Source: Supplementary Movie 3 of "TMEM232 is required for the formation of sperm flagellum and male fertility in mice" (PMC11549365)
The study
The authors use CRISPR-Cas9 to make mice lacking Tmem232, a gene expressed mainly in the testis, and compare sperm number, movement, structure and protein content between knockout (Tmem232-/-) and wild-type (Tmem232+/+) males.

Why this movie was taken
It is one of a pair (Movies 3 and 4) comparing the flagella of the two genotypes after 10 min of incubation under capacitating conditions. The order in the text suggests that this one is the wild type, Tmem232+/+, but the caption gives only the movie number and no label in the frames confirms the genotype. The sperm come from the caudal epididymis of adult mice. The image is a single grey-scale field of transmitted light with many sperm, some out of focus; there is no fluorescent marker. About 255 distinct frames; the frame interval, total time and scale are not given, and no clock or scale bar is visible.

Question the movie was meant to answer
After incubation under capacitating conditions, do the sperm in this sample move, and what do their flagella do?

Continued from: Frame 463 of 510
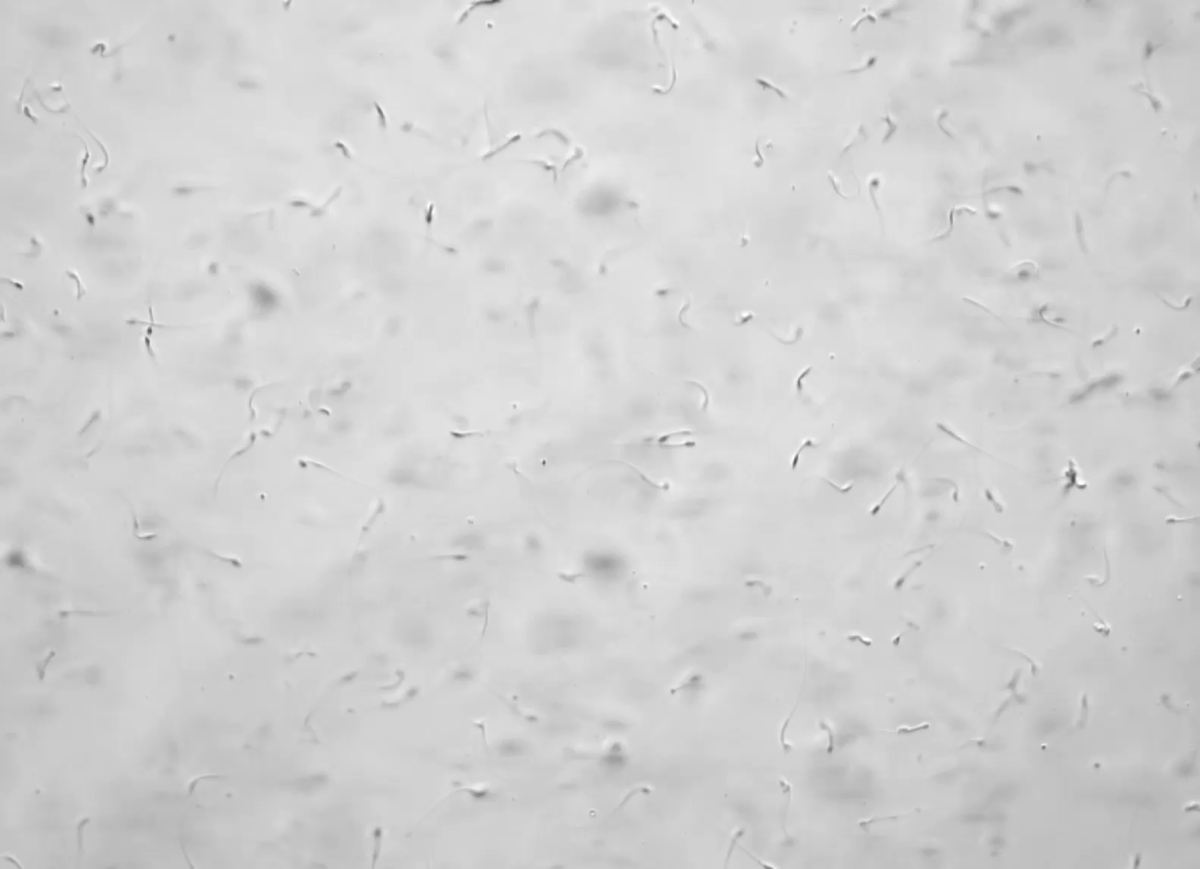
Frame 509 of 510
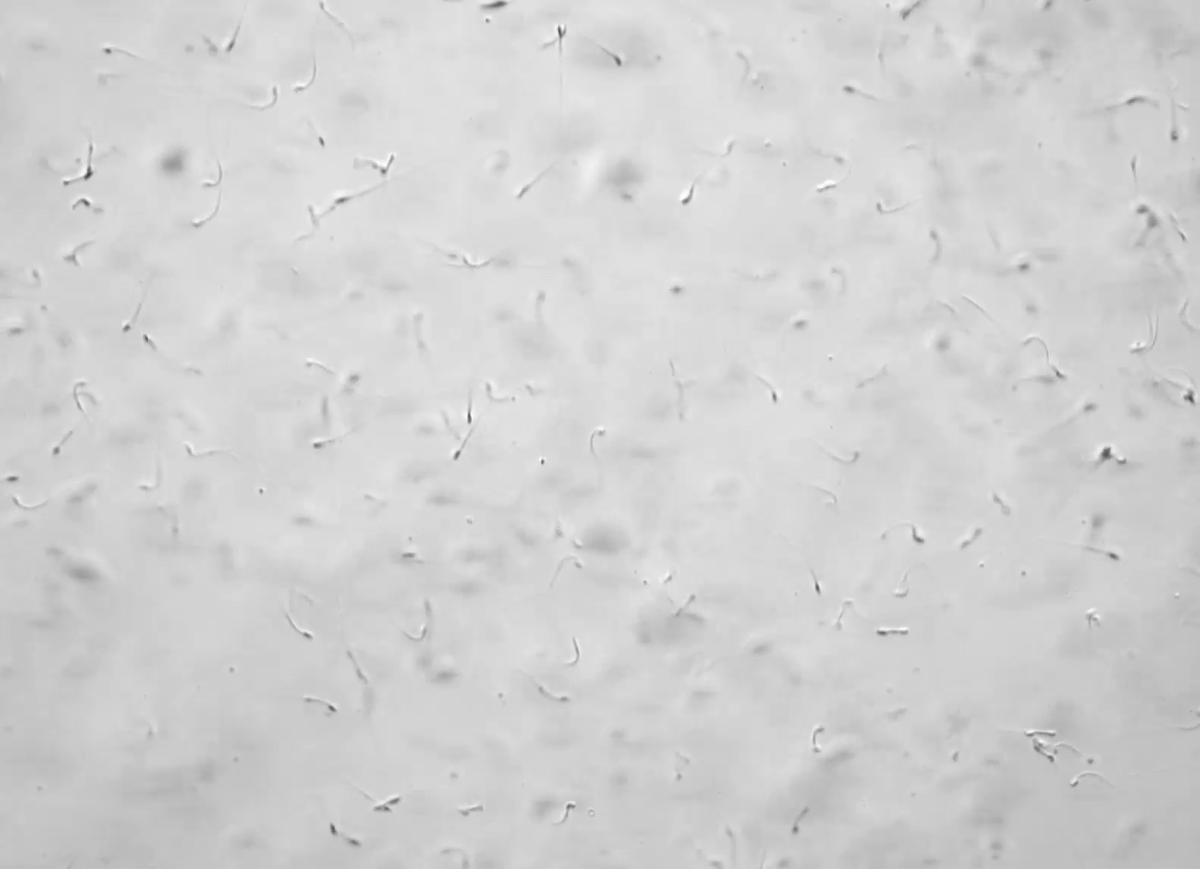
The sperm population is still swimming strongly as the movie ends, so axonemal bending has lasted throughout with no visible fading. Most free cells again change places, and the slow cell whose beat could be followed still arches to alternate sides about every ten frames, the same rhythm as before. The left-hand group keeps its up-and-left heading for more than two visible sperm lengths, repeatedly flattening and rounding as a blur, while another dark blur at the left edge moves about one length to the right. With a speck between them fixed, separate propulsion fits better than shared flow. A V-shaped unit, probably two or three sperm, gains about one length as its arms open and close; the compact right-hand group drifts less than that.

One sperm near the left keeps its head in place while its tail changes angle and neighbours cross it, so it is probably tethered but still weakly beating, or jostled.

Most of these sperm therefore move with flexible, reversibly bending flagella, as expected of wild type. Hyperactivation and genotype remain unproven.

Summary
Each sperm swims with an axoneme in which, as known from other work, ATP-driven dynein slides microtubule doublets and anchoring turns sliding into bending. No time scale is given, so times are frame numbers. At frame 1, tails were straight, arched or hooked, which could not by itself show motility. By frame 65 most in-focus cells had changed place while specks and a few sperm stayed, showing active swimming; this turnover continued to frame 509 without visible decline. Cells followed frame by frame bend reversibly: fast ones hook and straighten every few frames along nearly straight paths, and slower ones repeat their bends every five to twelve frames or so. A minority stayed fixed, probably inactive or attached; one of these appears to have been carried off by a group by frame 151. Several sperm groups travelled too, some turning in and out of focus. Neighbouring groups moved oppositely at frames 329–371, and by frames 401–431 two led with compact or fanned fronts and trailing flagella, so members' unequal or aligned thrust probably drove them.

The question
The movie answers this in large part. Most sperm move: only about 2% of detected features keep their place over 50 frames, no more than chance would give, while fixed specks rule out a shift of the whole field. In Movie 4 about 95% stay put over a longer stretch of its frames. The flagella bend deeply and reversibly, and the bending carries the cells forward (one sperm makes about six full cycles at frames 287–329, another a regular series at frames 441–500). Beat frequency in hertz cannot be given without the frame interval. Some beats look two-sided and others one-sided, and rolling can change the apparent side, so the share of hyperactivated cells is unresolved. Vigorous motility here and its near absence in Movie 4 fit wild type and knockout; an independent study found that lack of TMEM232 removes the seventh outer doublet and its dense fibre (PMC10296807). The frames themselves do not label genotype.

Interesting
First, sperm groups propel themselves, some with stout fronts leading and flagella trailing (frames 371–431). I am fairly confident of self-propulsion, but not of function. In deer mice, grouped sperm swim straighter but not faster, and large groups cancel their own thrust (PMC4123693); a trio of mouse sperm joined at the head progressed faster than a single cell (PMC4354980). Tracking groups by size at high speed, at several dilutions, would test whether they gain here.

Second, some encounters dissolve (frames 151–181 and 263–287) while compact groups persist. In several persistent groups the heads point outward and the cells seem joined behind the midpiece, so tail adhesion is at least as likely as head adhesion. This is moderately sure for the geometry, speculative for the cause. Head and midpiece labels, washing and mild protease treatment could test it.

Third, slow cells differ in their beat: one alternates sides about every seven frames (frames 287–329), while another hooks mostly to one side (frames 181–245). They may differ in calcium-dependent asymmetry, or only in rolling. Confidence is low. High-speed imaging that shows head orientation, repeated at 10 and 60 minutes, would distinguish these.

